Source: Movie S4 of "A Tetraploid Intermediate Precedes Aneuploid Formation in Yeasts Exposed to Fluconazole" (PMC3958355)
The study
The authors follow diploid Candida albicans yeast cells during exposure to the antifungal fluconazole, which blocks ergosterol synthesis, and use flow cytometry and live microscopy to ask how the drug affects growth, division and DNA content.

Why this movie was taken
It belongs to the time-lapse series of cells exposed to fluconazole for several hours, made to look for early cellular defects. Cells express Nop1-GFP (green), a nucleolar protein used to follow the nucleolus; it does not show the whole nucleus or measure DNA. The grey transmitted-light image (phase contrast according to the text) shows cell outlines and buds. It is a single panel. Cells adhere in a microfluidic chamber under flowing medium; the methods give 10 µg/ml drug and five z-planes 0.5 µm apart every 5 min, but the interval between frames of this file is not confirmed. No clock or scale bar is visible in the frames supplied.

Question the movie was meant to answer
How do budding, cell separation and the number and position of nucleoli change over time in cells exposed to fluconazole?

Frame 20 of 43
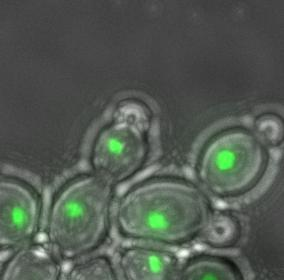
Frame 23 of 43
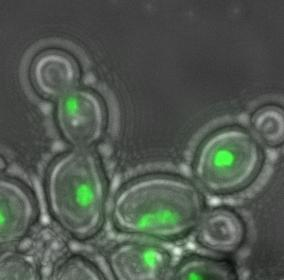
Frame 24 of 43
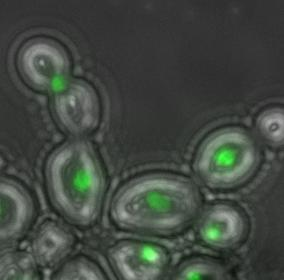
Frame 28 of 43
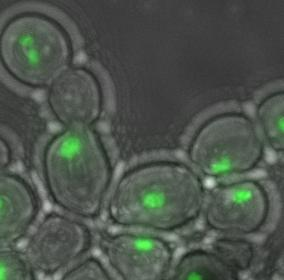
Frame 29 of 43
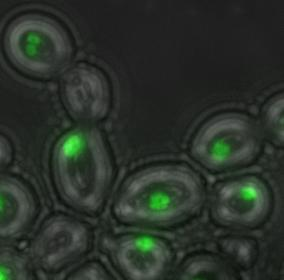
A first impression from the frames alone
An undivided nucleolus enters the bud neck as a compact body, then divides on the bud side and leaves the middle compartment empty. Seen: the daughter's nucleolus lies near the bud neck at 23 and is a single compact body in the neck at 24, with none behind it. It is two bodies at 25-26, one in the bud and one at the neck, and both lie in the bud at 27-28. Other cells pass Nop1-GFP through the neck while a share stays behind, and often as a drawn-out streak (frames 8, 14, 36-37). Here migration comes before splitting, so the likely error is nuclear position before anaphase, not a failure to pull the nucleolus apart. Inference: excess pull from the bud cortex, loss of the pull that holds the nucleus in the mother, or an unusually wide neck. Spindle and DNA are unlabelled, and this is one clear case.

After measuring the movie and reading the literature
Middle cell loses its whole nucleolus to bud
In one three-cell chain of drug-treated Candida yeast, the middle cell's nucleolus moved into the bud neck in one piece, split with one half in the bud and one in the neck, and then both halves joined in the bud, leaving the middle cell with no visible nucleolus to the end of the film.

What cannot be settled comes first. This movie labels only the nucleolus, so whether the nucleus crossed before anaphase, and what pulled it, is untested. The event is seen in one cell, and the two other trimera movies opened (S5, S6) do not repeat it.

Budding yeasts normally leave half of the dividing nucleus in the mother. Here the middle cell of a three-cell chain, under fluconazole, does not keep its nucleolus. At frame 23 the nucleolus lies near the neck to the bud; at 24 it is one compact body in that neck (eccentricity 0.47). At 25-26 there are two bodies, one in the bud and one still in the neck; from 27 both are in the bud. Total signal is 21.4k at 24 and 22.4k, 21.9k and 25.3k at 25-27. The drop from 28.2k at 23 (x0.76) is slightly larger than in two reference nucleoli (x0.81, x0.83), so a small loss is possible, but the middle cell falls from 37.9 counts to 2.5-5.5, and no nucleolus is seen there later.

The first reader missed the ending. The two bodies reach 51 px apart at frame 26, with the trailing one in the neck, then approach and become one by 32. The mother's nucleolus also becomes two bodies at 26-27 and one from 28. This resembles the paper's 'mitotic collapse', at both ends of one chain. A division straddling the neck, with the trailing half pulled in, fits as well as or better than misplacement before anaphase. The order rests on one frame, at about 10 min sampling.

Comparison: in S5 and S6 the daughter nucleus starts dividing in the middle cell and one nucleolus stays there, which speaks against a common behaviour. In the no-drug S2 the nucleolus stretches toward the neck and a share stays. S1 shows a looser relative: all visible nucleoli on the bud side at frame 25, one later back in the mother.

The paper prints this very cell in Figure 4A and cites its 960 min granddaughter as tetraploid. Figure S4 shows sister nuclei re-fusing in a granddaughter, but there the mother refills the middle cell. The text's two outcomes in 19 trimeras both leave two compartments with one nucleolus each; this empty middle cell is not described in the passages read. Related work: trimeras in septin-related mutants, unequal chromatin in Cryptococcus under the drug, hyphal division away from the septal plane.

So: a real single event, largely published as pictures, of a known kind with an unremarked outcome. The bud-pull, lost-hold and wide-neck ideas have no direct evidence here.

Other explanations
1) First reader's reading: the whole nucleus crosses before anaphase because it is mispositioned (excess bud pull or lost mother-side hold). For: compact neck body, nearly conserved signal. Against or untested: no spindle or DNA marker; the trailing body stays in the neck for two frames, as a neck-straddling division would look; about 10 min sampling when normal sister separation follows within 10 min. It can be combined with the best reading. About 25%. 2) Only the nucleolus left and a DNA mass stayed in the middle cell. For: Nop1 does not show the whole nucleus; the authors cite it only as a proxy. Against: no Nop1 body reappears there in about 19 frames. Needs a histone marker. About 12%. 3) Focus or projection hides a nucleolus in the middle cell. Against: emptiness persists through changing focus while neighbours stay visible, and Figure 4A shows the same. About 3%. Unusually wide neck: not measured.

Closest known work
Nearest: PMC3958355, the source paper (opened). Same: the same cell in Figure 4A, and re-fusion of sister nuclei in a granddaughter in Figure S4. Different: in Figure S4 the mother refills the middle cell; migration before splitting and the empty middle cell are not discussed. Left as new: the frame 24 stage and the empty-middle outcome, in one cell. PMC5797091 (opened, passages): C. albicans int1 sep7 mutants form trimeras with Nop1-marked segregation errors; no emptied middle cell in passages read. PMC4767323 (opened, passages): hyphal nuclei do not divide across the septal plane; they divide in the mother compartment and one sister then migrates; no drug. PMC5471349 (opened, passages): Cryptococcus in fluconazole, unequal chromatin among trimera cells; its nucleus normally enters the bud before dividing. PMC12584667, PMC11142667 (abstracts only): division in the bud is usual in many basidiomycete yeasts.

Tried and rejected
Nucleolar signal left in the middle cell: none above about 12 counts at 24-31. Dimming at 24 as loss of half the nucleolus: rejected, since references fall x0.81-0.83 against x0.76 and the later halves sum to the same total. Repeated frames: none. Exact repeat in S5 and S6: absent. Not run: neck width (halo and focus change between frames); histone, spindle or envelope test (no such marker in this movie).

